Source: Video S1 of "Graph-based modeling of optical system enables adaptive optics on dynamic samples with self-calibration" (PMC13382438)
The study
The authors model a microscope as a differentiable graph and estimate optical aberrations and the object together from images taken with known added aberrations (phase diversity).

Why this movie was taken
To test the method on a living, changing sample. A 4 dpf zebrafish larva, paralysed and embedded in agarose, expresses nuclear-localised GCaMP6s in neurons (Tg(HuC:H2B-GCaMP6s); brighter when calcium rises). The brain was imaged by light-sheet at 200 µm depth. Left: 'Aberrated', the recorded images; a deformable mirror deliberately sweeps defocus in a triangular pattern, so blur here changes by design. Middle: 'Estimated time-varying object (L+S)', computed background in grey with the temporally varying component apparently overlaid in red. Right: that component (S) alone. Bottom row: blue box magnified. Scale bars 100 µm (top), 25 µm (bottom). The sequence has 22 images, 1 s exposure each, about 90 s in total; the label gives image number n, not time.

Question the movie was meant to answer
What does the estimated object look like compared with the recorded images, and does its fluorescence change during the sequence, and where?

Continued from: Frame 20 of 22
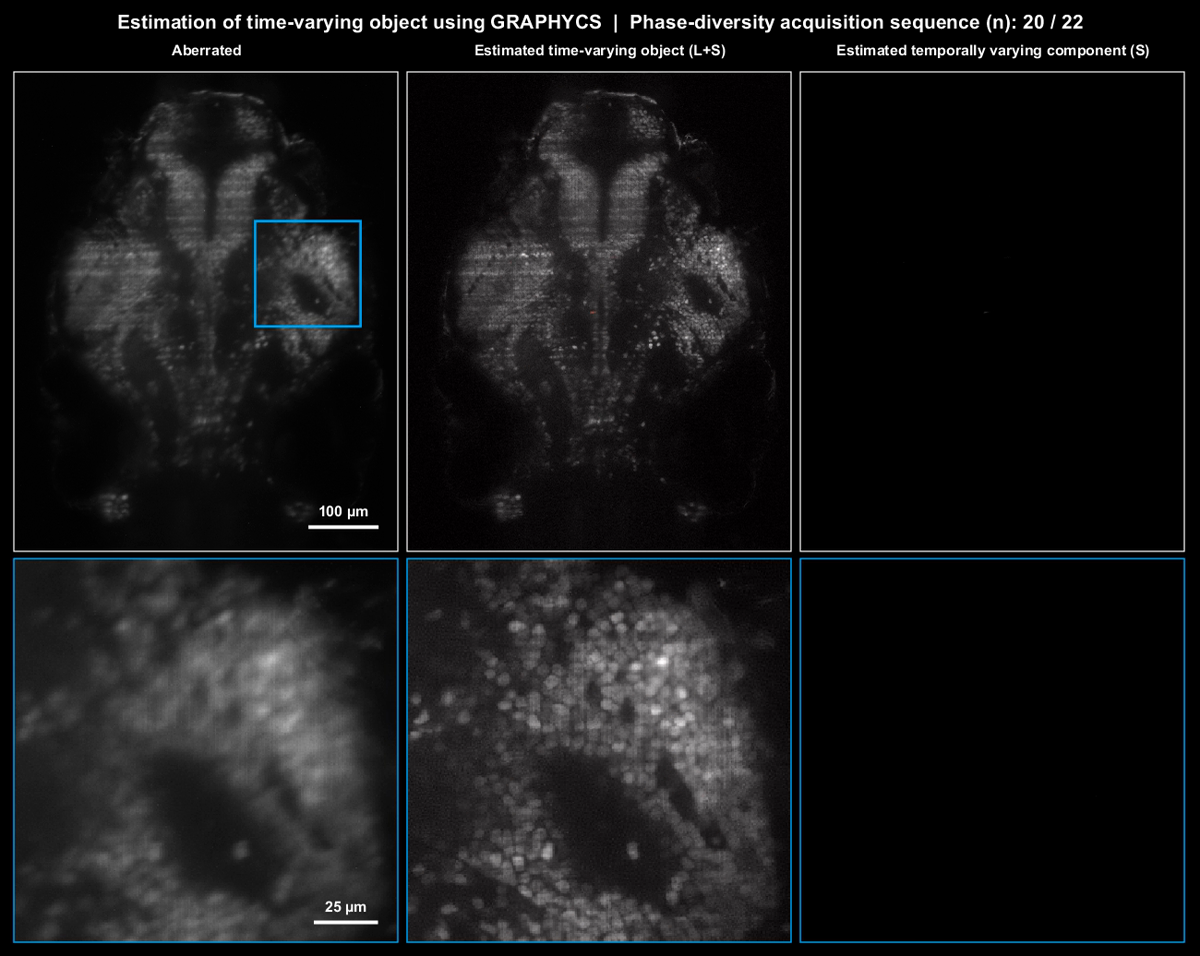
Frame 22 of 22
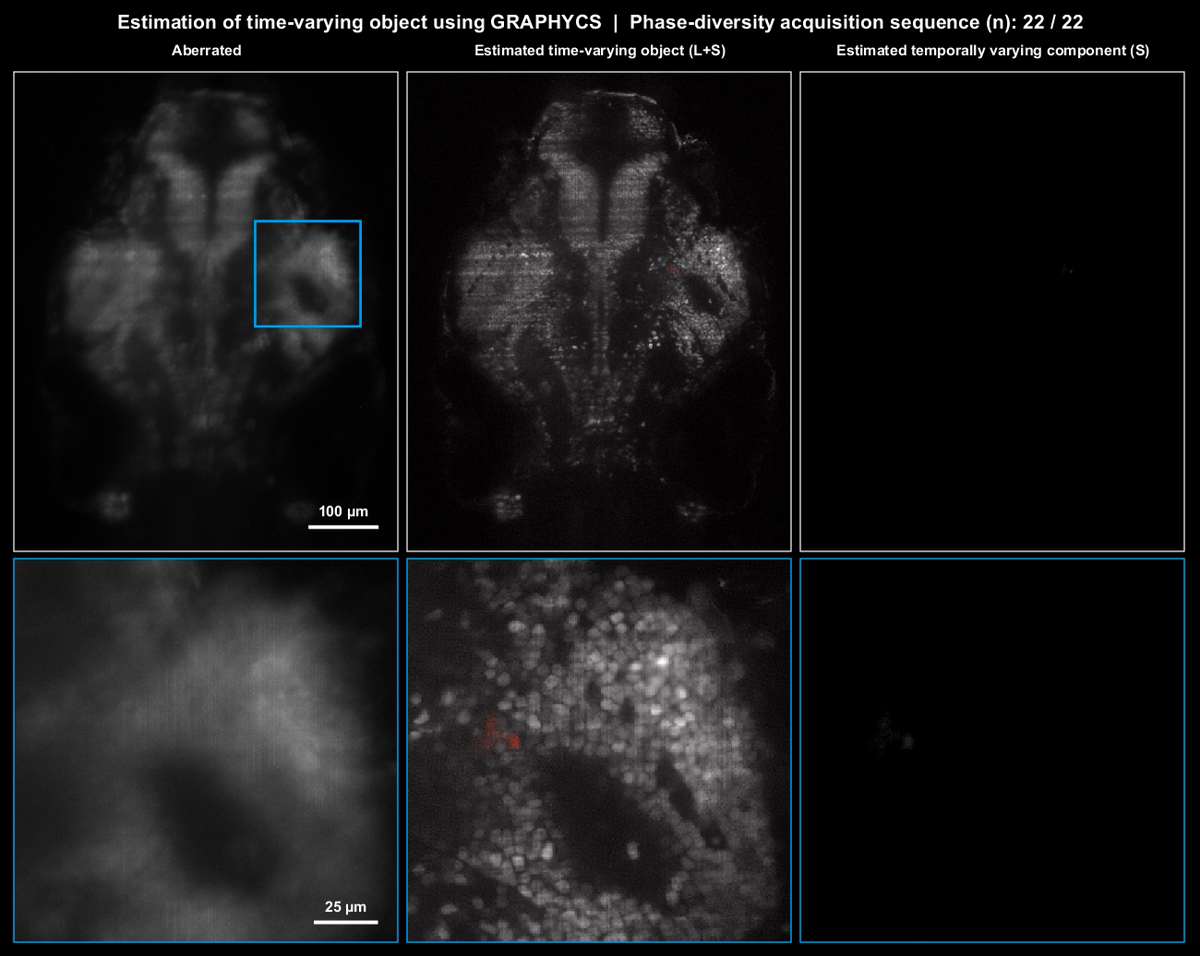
The headward neurons fall quiet again over these last roughly 8 s. At image 21, which shares the focus of images 9 and 11, S is empty and the nuclei that brightened at image 20 are back near the level they had at image 11. The small rise at image 20 was therefore brief, although blur this strong would dilute any remnant.

S then returns weakly at image 22 as one nucleus-sized spot with haze on its midline side, among sparse cells at the headward, inner side of the neuropil. The recording is too blurred to resolve a nucleus there, but the spot is about a quarter brighter than at image 10, which has the same defocus. A neuron or small group there has probably started to respond, with the haze reflecting the blur; no later image can test whether the signal lasts.

The headward nuclei keep their pattern in the estimate because its background has not changed in any image.

Across the sequence, the estimate resolves nuclei that the recordings merge. The best-supported calcium changes are in the headward cluster at images 1–3, 6–7 and 13, where recordings at matched focus change with S. S marks sites of change well but drops weak ones, as at images 5 and 20.

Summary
In this larval brain, firing lets calcium enter a neuron and its nucleus, where GCaMP6s brightens and then fades over about 4 s [PMC8154985]. Most neurons kept steady fluorescence, while a group in the headward part of the boxed lobe varied most. At the start, several of these nuclei and one cell beside the neuropil were bright in the recording and in S, along with a patch in the headward medial cell mass and single cells in the hindbrain and opposite lobe. The active members of the headward group changed by image 6 (about 20 s), a much larger group joined at image 7 (about 25 s), and the region was quiet by image 12. Several of its cells fired again at image 13 (about 49 s) and were quiet from 14 to 19. A small rise at image 20 passed within one image, and a weak new spot appeared beside the neuropil at image 22 (about 86 s).

The sweep repeats every 12 images, so sets such as 1, 7, 13 and 19, or 2, 6, 14 and 18, share the same focus. Within these sets the isolated neuron inside the neuropil stays within about 10%, whereas the brightest headward nucleus falls by about 40% from image 1 to 19. These changes are not caused by focus.

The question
Largely answered. The estimate clearly resolves nuclei that merge in the recordings, especially at images 4, 10 and 22, although without an independent sharp reference their accuracy is untested. Fluorescence does change, mainly in the boxed lobe's headward cluster at images 1–3, 6–7 and 13, with smaller responses elsewhere, including cells tailward of the box, beside the neuropil, in the opposite lobe and near the midline. Most S spots large enough to check, including the patches at images 4, 10, 14 and 22, coincide with a local brightening of the recording at matched focus. S is incomplete: it was nearly empty in the box at images 5 and 20, when the recording still showed headward nuclei raised. The grey background is identical in all 22 images, so it cannot show slow changes, and it displays the brightest headward nucleus as constantly bright when the recording shows it varying.

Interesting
1. Neighbouring headward neurons brighten in overlapping episodes with changing membership. They could form a spontaneous assembly; in larval tectum, compact assemblies persist after the eyes are removed and so probably arise within the tectum [PMC6021757]. I am confident of the episodes, less so of the region's identity or the circuit. Fast volumetric imaging at fixed focus, with local silencing, would test this.

2. One neuron sits alone inside the neuropil and keeps steady fluorescence. If this is tectal neuropil, it could be a superficial interneuron, a GABAergic type known to lie there [PMC6418075], or a displaced cell. I am confident of its position, not its identity. Sparse membrane labelling, transmitter markers and visual stimulation would help.

3. Paired compact cell clusters lie beside the hindbrain, separate from the main brain tissue, and show only a weak S trace in one of them at the start. They may be cranial sensory ganglia, quiet because the larva is immobile and apparently unstimulated. Their pairing is clear; their identity is a guess. Ganglion markers, a brain atlas, and touch, sound or water-flow stimuli could test it.

